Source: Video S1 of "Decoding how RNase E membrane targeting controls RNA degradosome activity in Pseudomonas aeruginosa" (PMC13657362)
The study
RNase E is the core component of the RNA degradosome, the main RNA-degrading machinery, and carries a short amphipathic helix called the membrane-targeting sequence (MTS). The authors compare bacteria with native RNase E, with RNase E lacking the MTS, and with the MTS replaced by a helix from E. coli MinD, looking at localization, growth, virulence and RNA.

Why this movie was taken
It is the native, full-length reference for the time-lapse comparison of the three variants. Live, exponentially growing PAO1 cells lie on an agarose pad with dilute LB. Green: RNase E-msfGFP expressed from its native chromosomal locus. Magenta: FM4-64, a membrane dye. Single merged panel, structured illumination microscopy (SIM), one frame every 5 s, 25 frames, printed clock 0 to 120 s. Scale bar 4 µm.

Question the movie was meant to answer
Where is the RNase E signal within the cells, and how does its distribution behave, if it changes at all, over two minutes?

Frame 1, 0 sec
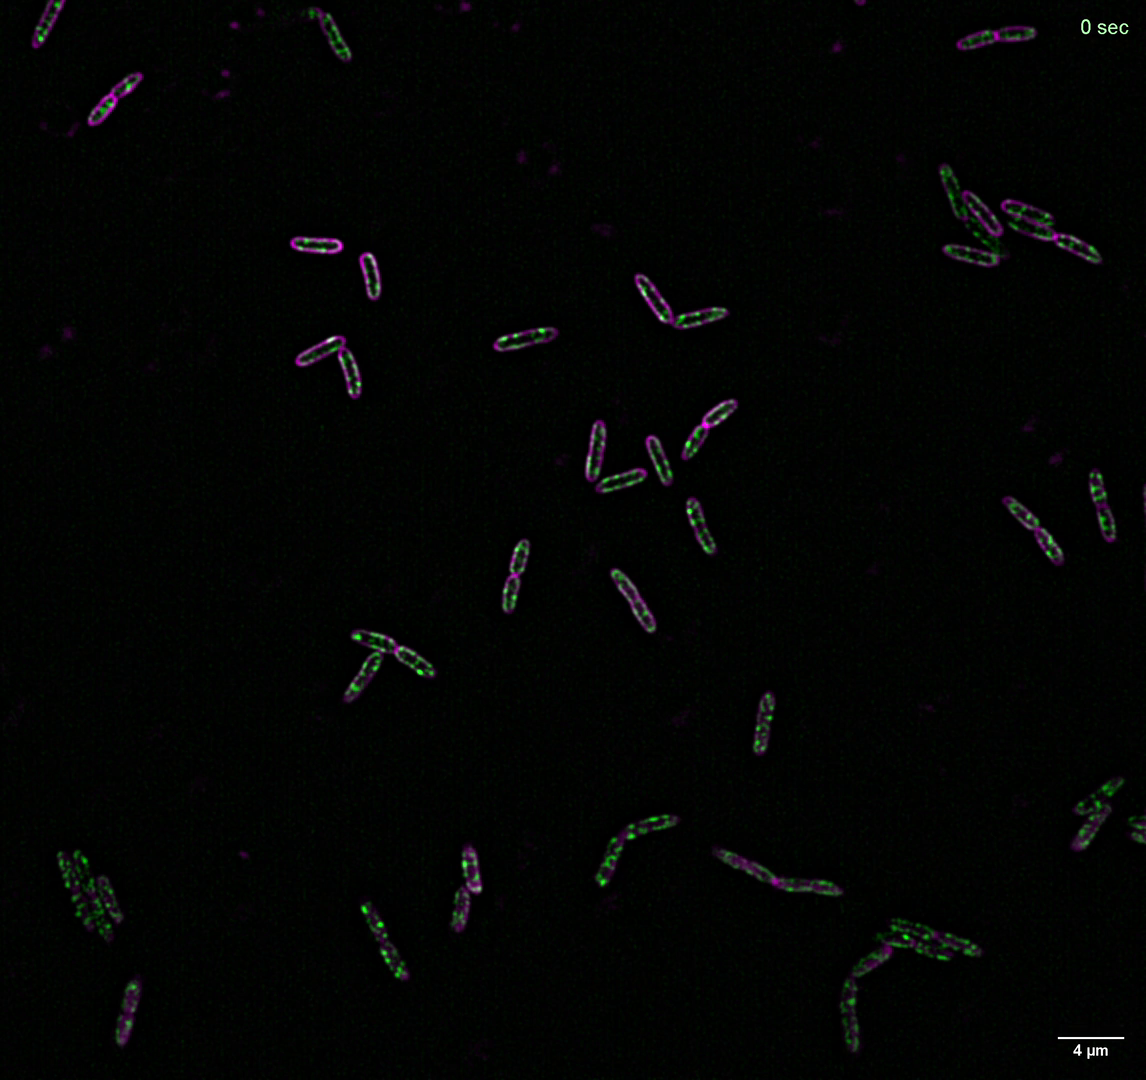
These P. aeruginosa cells hold RNase E at the inner face of the cytoplasmic membrane, where it probably scaffolds RNA degradosomes. RNase E cuts single-stranded RNA with its N-terminal domain, while its disordered C-terminal half recruits partner proteins; in E. coli, an amphipathic helix in that half inserts into the inner membrane, keeping mRNA decay away from the nucleoid, where transcripts are made. The MTS is expected to do the same job here, and this native strain shows what normal anchoring looks like before the helix is removed or swapped.

At time zero, RNase E-msfGFP forms discrete bright foci joined by weaker signal, lining both long sides of most rods just inside or overlapping the FM4-64 envelope, while the cell interior is much dimmer. The foci are spread along the cell length, with no consistent polar cluster. Where foci seem to fill the cell width, as in some crowded cells, the focal plane probably grazes the membrane. Many cells are constricted or paired, with FM4-64 concentrated at the division site and little RNase E there, which fits a growing population. Foci may be degradosomes clustered on RNA, though SIM reconstruction can exaggerate graininess. One frame cannot say whether they are fixed or mobile; the next two minutes can.

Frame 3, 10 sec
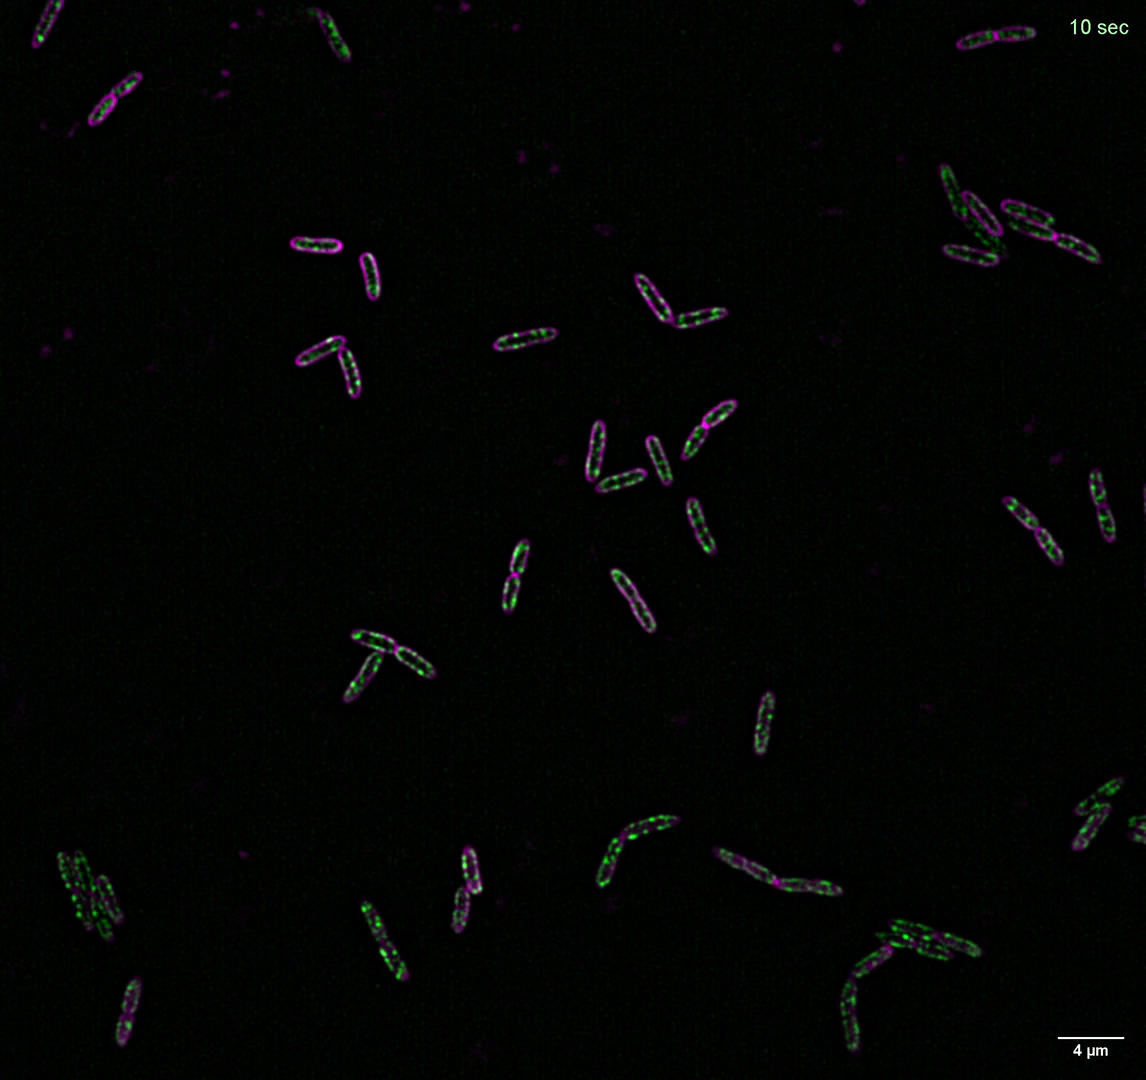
RNase E stays at the membrane while many of its foci redistribute along it within seconds, although the brightest mostly hold their place. Over these 10 s, the rods and their FM4-64 outlines hardly move, yet the weaker RNase E-msfGFP pattern differs at each 5 s step. In the lower cell of the bent pair and in the isolated rod nearby, some spots fade while others brighten elsewhere along the envelope. The strong spot beside the bent pair's junction and the one near the outer tip of the right-hand cell in the three-cell group do not move. The interior remains dimmer, so the anchoring is persistent even though part of the clustering is not fixed.

This fits RNase E diffusing within the membrane while clusters gather and disperse. In PAO1, rifampicin smooths the foci out, so clustering depends on RNA (PMC11964227), as in E. coli (PMC4372235); RNA itself is not visible here, and 5 s sampling cannot tell a moving focus from one dissolving as another forms. Small focus shifts add to the flicker, but RNase E without the MTS keeps its foci in place under the same imaging, so reconstruction noise is unlikely to be the main cause.

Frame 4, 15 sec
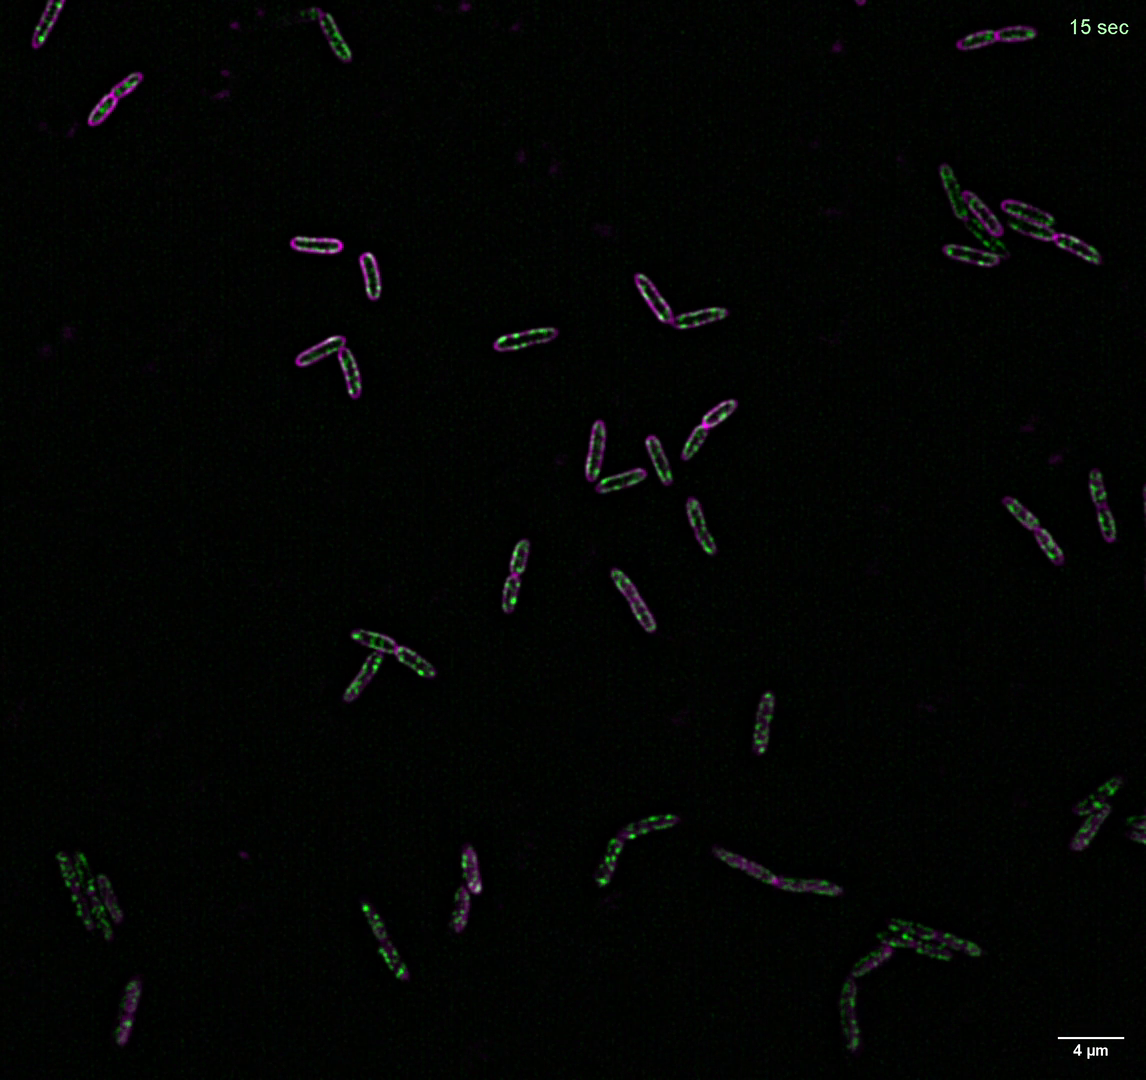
RNase E continues to rearrange on the membrane, but not every cluster turns over within one 5 s step. In the bent pair, a bright RNase E-msfGFP focus beside the junction stays in nearly the same place while the pattern in the lower cell changes. A bright focus in the nearby crowded group also persists, whereas in the constricted pair a strong focus now stands out in the lower daughter. This mix suggests clusters with different lifetimes or mobilities, perhaps reflecting how much RNA each holds, though neither the RNA nor the exchange of molecules within a focus is visible.

In the isolated rod and several lower cells, foci now appear across the cell width as FM4-64 outlines weaken. The focal plane has probably shifted toward the upper or lower membrane, so this is more likely RNase E on that surface than release into the cytoplasm. Rods still in sharp mid-section keep their dim interiors.

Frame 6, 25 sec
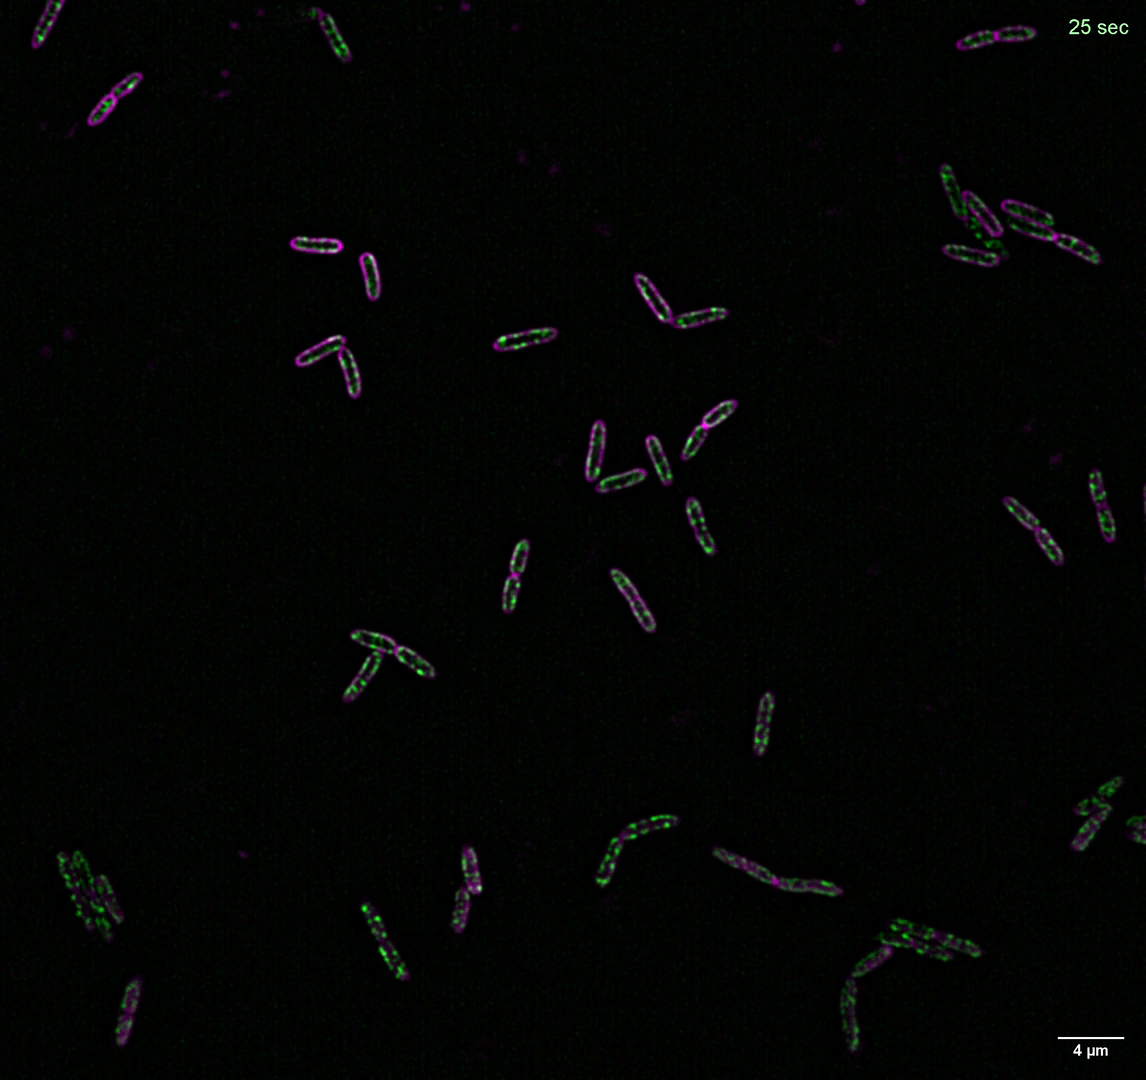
RNase E keeps rearranging along the membrane, but its strongest clusters outlast these 10 s. In the lower daughter of the constricted pair, the strong RNase E-msfGFP focus fades only slightly, stays within about 0.1 µm of the same place and is still the brightest there at 25 s. The lower-left rod keeps a bright focus near one tip, and the spot at the junction of the small touching pair also lasts. The spot beside the bent pair's junction instead loses about a quarter of its brightness by 20 s, and weaker foci change in most cells. This strengthens the case for mixed lifetimes.

One possible cause is that multivalent RNase E gathers where RNA is bound and disperses as that RNA is degraded or released; diffusion along the membrane or out of the focal plane could look similar.

The changes show no shared direction and no sweep from pole to pole, so they look local to each cluster, although 10 s is too short to exclude slow oscillation. Cells in mid-section keep dim interiors, arguing against large-scale detachment.

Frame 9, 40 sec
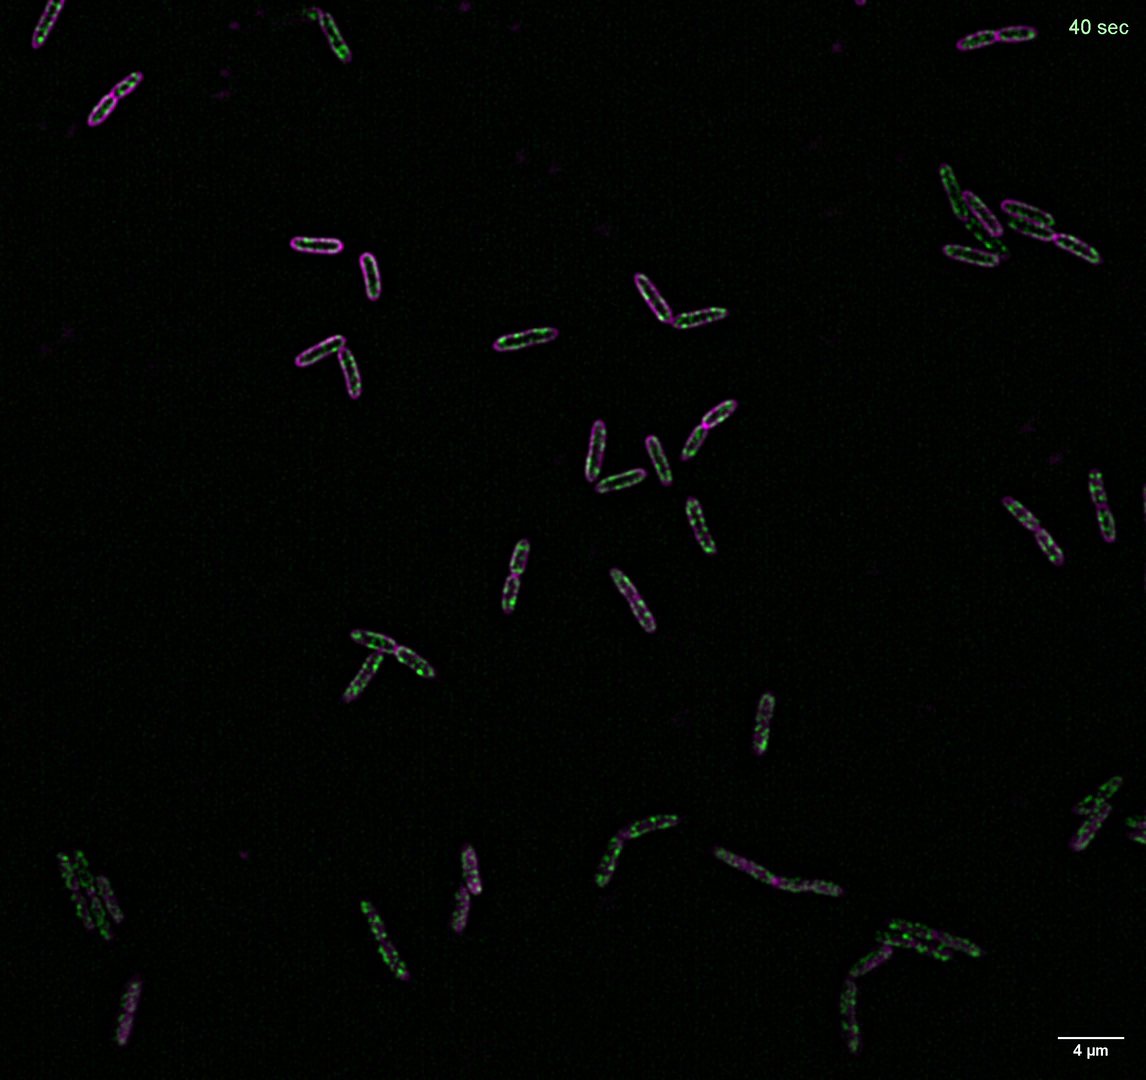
RNase E keeps reshuffling along the membrane without any net relocation, as expected of a dynamic steady state in which clusters form and disperse at similar rates. In the lower daughter of the constricted pair, the RNase E-msfGFP focus near the free pole weakens and spreads along the side at 30-35 s, then is compact and bright again at 40 s within about 0.2 µm of where it was, while weaker foci along the sides change. In the three-cell group, a focus near the outer tip of the right-hand cell stays fixed throughout, and the junction spot in the small touching pair survives, though it dims at 40 s. The isolated rod gathers its brightest signal near one end. Other cells show no matching polar accumulation, so these look like local clusters.

In E. coli, RNase E diffuses at roughly 0.02 µm²/s on average, time spent on RNA included (PMC12594526), enough to spread about half a micrometre in 5 s. If P. aeruginosa is similar, diffusion could explain much of the turnover, whereas foci that hold their place for 15 s probably reflect molecules held together or continually replaced.

Several lower cells look dimmer and grainier at 40 s as their FM4-64 outlines fade abruptly, so a focus shift is likelier there than RNase E loss.

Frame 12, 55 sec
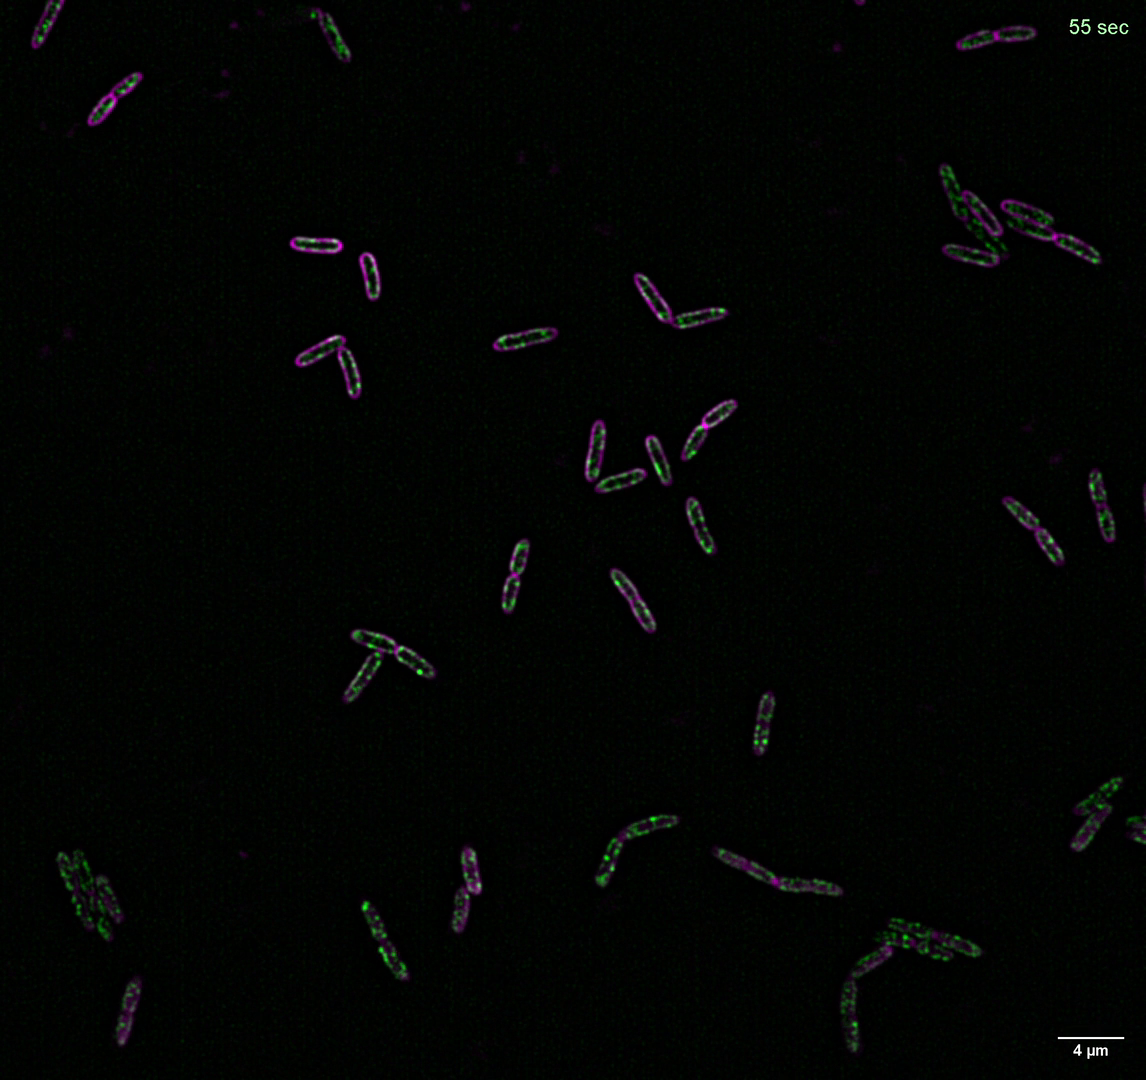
RNase E still turns over locally, but some clusters clearly outlast the general reshuffling. In the three-cell group, the RNase E-msfGFP focus near the outer tip of the right-hand cell stays put through 55 s, at the place it held at 0 s and still bright, while weaker neighbours change. The isolated rod below and to the right of that group keeps about two fifths of its signal in the third of the cell near one pole, but within that region an elongated patch at 40 s becomes several separate foci by 55 s. RNase E there regroups without leaving that part of the cell.

That contrast within the same field makes whole-field drift an unlikely sole cause. Probably, some RNase E is held by RNA or partner proteins while the rest diffuses along the membrane, though the movie cannot separate retention from steady replacement.

Several lower cells, including the long chain, regain clearer FM4-64 outlines, with RNase E along their edges and dimmer interiors. This recovery supports focus drift over bleaching as the main cause of their earlier grainy look, and indicates that RNase E had not left the membrane.

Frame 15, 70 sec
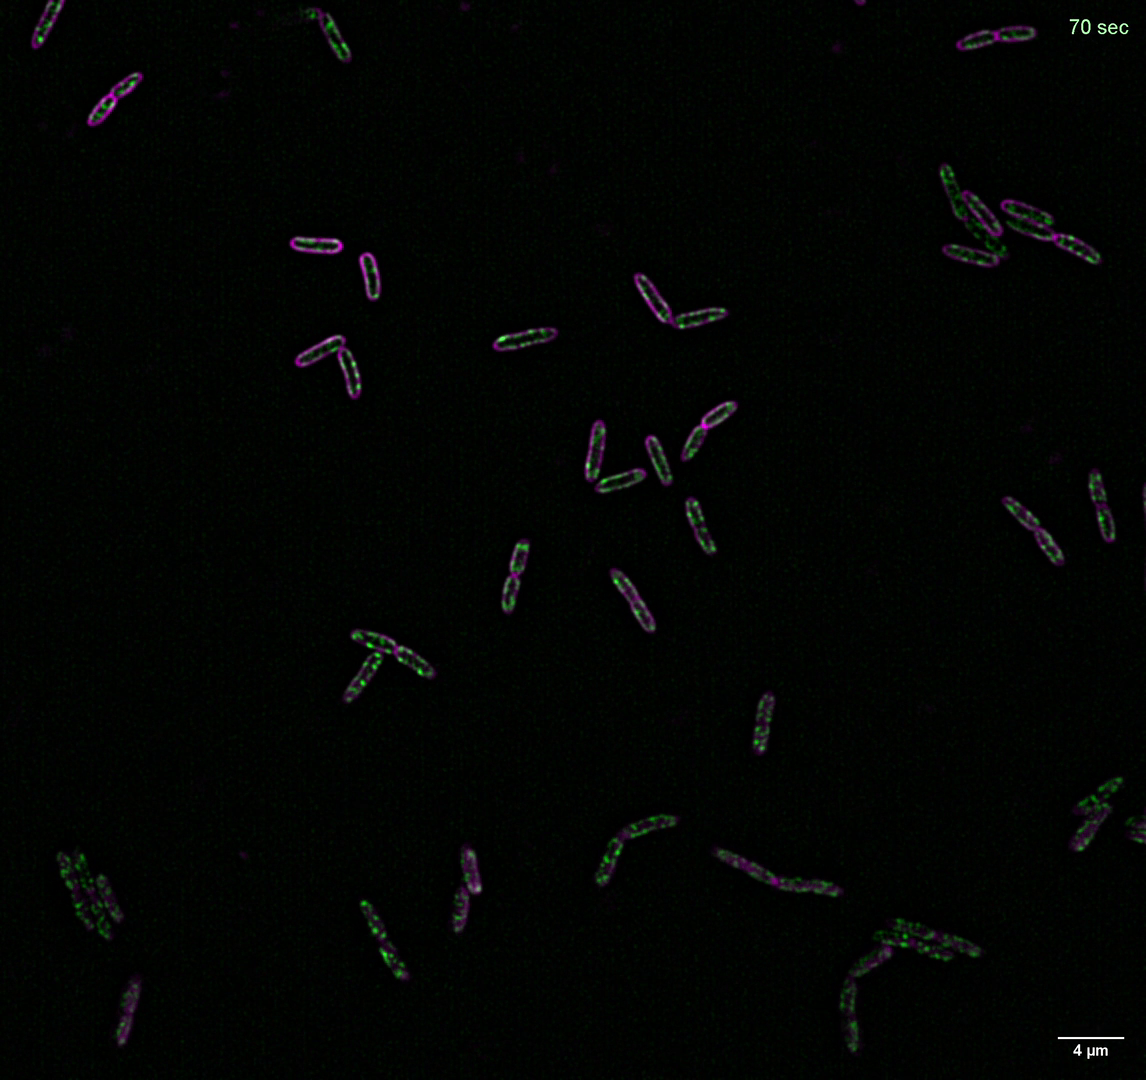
RNase E still holds its strongest clusters in place while weaker ones come and go around them. In the three-cell group, the RNase E-msfGFP focus near the outer tip of the right-hand cell dims by roughly a tenth at 60-65 s but remains the brightest spot in that cell at 70 s, at the place it has held since 0 s. In the adjoining lower cell, a focus absent at 65 s stands out at 70 s. The tip focus in the lower-left rod dims at 70 s but remains; FM4-64 outlines weaken abruptly in the same frame across the field, so a focus shift is the likelier cause there.

This suggests a wide range of lifetimes, from under 5 s to more than a minute. Probably, RNase E is retained where RNA or partner proteins hold a cluster together, or one site keeps recruiting new RNase E as earlier molecules leave; a steady spot cannot tell these apart. Rods in sharp mid-section keep peripheral RNase E and dim interiors, so clusters can change without obvious detachment from the membrane.

